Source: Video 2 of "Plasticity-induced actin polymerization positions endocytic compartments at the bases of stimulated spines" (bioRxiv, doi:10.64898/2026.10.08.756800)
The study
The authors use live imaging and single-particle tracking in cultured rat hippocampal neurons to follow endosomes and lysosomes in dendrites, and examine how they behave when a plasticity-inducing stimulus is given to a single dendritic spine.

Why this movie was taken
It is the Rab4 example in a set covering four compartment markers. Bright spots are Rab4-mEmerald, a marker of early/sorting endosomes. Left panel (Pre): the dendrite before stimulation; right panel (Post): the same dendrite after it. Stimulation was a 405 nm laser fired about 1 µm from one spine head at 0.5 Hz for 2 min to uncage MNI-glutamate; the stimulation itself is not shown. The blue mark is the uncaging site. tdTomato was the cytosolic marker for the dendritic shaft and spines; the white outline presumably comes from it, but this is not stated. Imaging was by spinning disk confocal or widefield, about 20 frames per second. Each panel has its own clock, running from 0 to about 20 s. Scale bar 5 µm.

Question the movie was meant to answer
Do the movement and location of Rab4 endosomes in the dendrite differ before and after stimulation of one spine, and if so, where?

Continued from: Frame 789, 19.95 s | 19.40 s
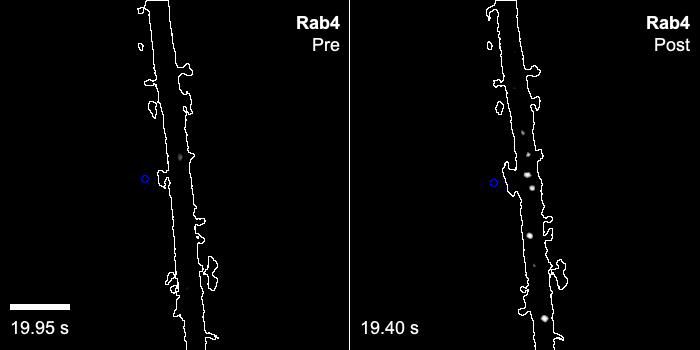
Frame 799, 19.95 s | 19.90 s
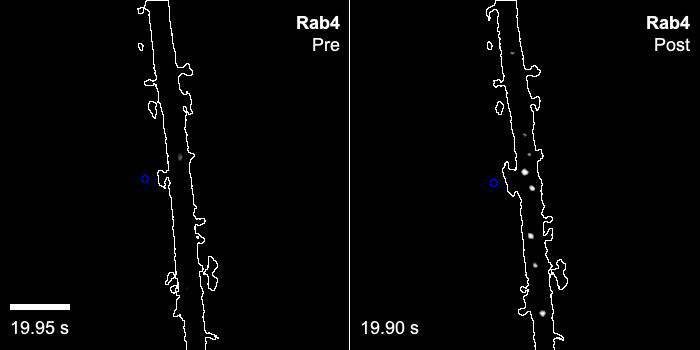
After stimulation, the middle and brightest of the three Rab4 endosomes beside the target spine moves again. It drifts about 0.3–0.35 µm in 0.5 s, partly along the shaft and partly toward the spine's side of it, while the other two shift by 0.1 µm or less. Drift of the dendrite cannot explain this. The direction resembles its excursion at about 17.30 s, from which it drifted back, so this could be another wobble on a loose hold as well as a release or renewed motor pull. Each endosome is therefore probably held separately. It stays in the shaft, so delivery into the spine is not shown.

The bright carrier in the lower shaft almost halts until about 19.70 s, then restarts toward the spine, reaching 2–3 µm/s in the last 0.1 s. Its pause was transient, unlike the two still endosomes ahead of it. The dim upper endosome has nearly stopped less than 2 µm from the cluster, but half a second is too short to call capture.

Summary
Rab4 endosomes sort internalised cargo and return some to the plasma membrane; in other work, motors on dendritic microtubules carry them. Before stimulation, carriers ran both ways, crossed at 0.70 s, and mixed bursts of up to about 6 µm/s with pauses. Every carrier that could be followed travelled at least 2 µm at some stage. A faint one passed the target spine at about 2.90 s. Two met near 6.60 s, travelled together and stretched apart by 9.50 s as they passed the spine. One then lingered within 2 µm of it for the last 10 s, while most others left and one more entered the lower shaft at about 15.00 s.

After stimulation, three endosomes beside the spine held their places to within about 0.4 µm for 19.90 s. Two roughly 5–7 µm along the shaft shifted by 0.6 µm or less, and on the other side a dim one about 11 µm away also stayed put. The hold is loose: the middle cluster member shifted at about 17.30 s, drifted back, and moved again after 19.40 s. Three others travelled: one left by about 2.00 s, one crept some 4 µm toward the spine over 20 s, and one entered the lower shaft by 18.20 s. None clearly entered a spine.

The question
The movie answers this partly. Movement and location differ: Pre is dominated by transit past the spine (0.00–9.50 s), ending with one clear endosome nearby at 19.95 s. Post has three in the shaft beside the spine from 0.00 to 19.90 s, and most of the others hardly move. Still endosomes lie on both sides, while a few carriers keep moving. This fits local retention and fewer long runs.

It does not show that glutamate caused retention. Arrival during the gap was not recorded, one Pre endosome also parked here, and this is one dendrite. The study's mock stimulation without caged glutamate is a useful comparison: long runs continue after it, including past the laser site, so laser light alone does not stop them there. Yet an endosome stays parked in the shaft about 3 µm from that mock site throughout its Pre recording. Parking alone is therefore not a sign of stimulation; the loss of runs is the more telling difference. Delivery into the stimulated spine is not seen.

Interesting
1. The Pre lingerer (19.95 s) and the outermost Post cluster member (0.00 s) occupy nearly the same shaft position, within a few tenths of a micrometre. An anchoring site, or even the same endosome, may predate stimulation. In other work, actin patches at spine bases stall dendritic lysosomes [PMC6669925]. The positional match is fairly strong, its meaning uncertain. Continuous imaging through uncaging, with actin and microtubule labels and brief actin disruption, would test this.

2. Two Pre endosomes joined, moved together and separated (6.60–9.50 s). This could be docking, or shared membrane drawn into a tubule that broke. Joint movement is clear; membrane continuity is not. A second-colour cargo or lumenal dye with super-resolution imaging could show exchange or fission.

3. Still Post endosomes are spread across about 18 µm of shaft, far beyond the spine itself, while others keep moving between and around them. Spreading calcium or individual tethering could explain this; I have low confidence in either, because still endosomes also occur in the mock recording. Dendritic calcium imaging with tracking, NMDA receptor block and more mock-stimulated dendrites would separate stimulus effects from quiet spells.

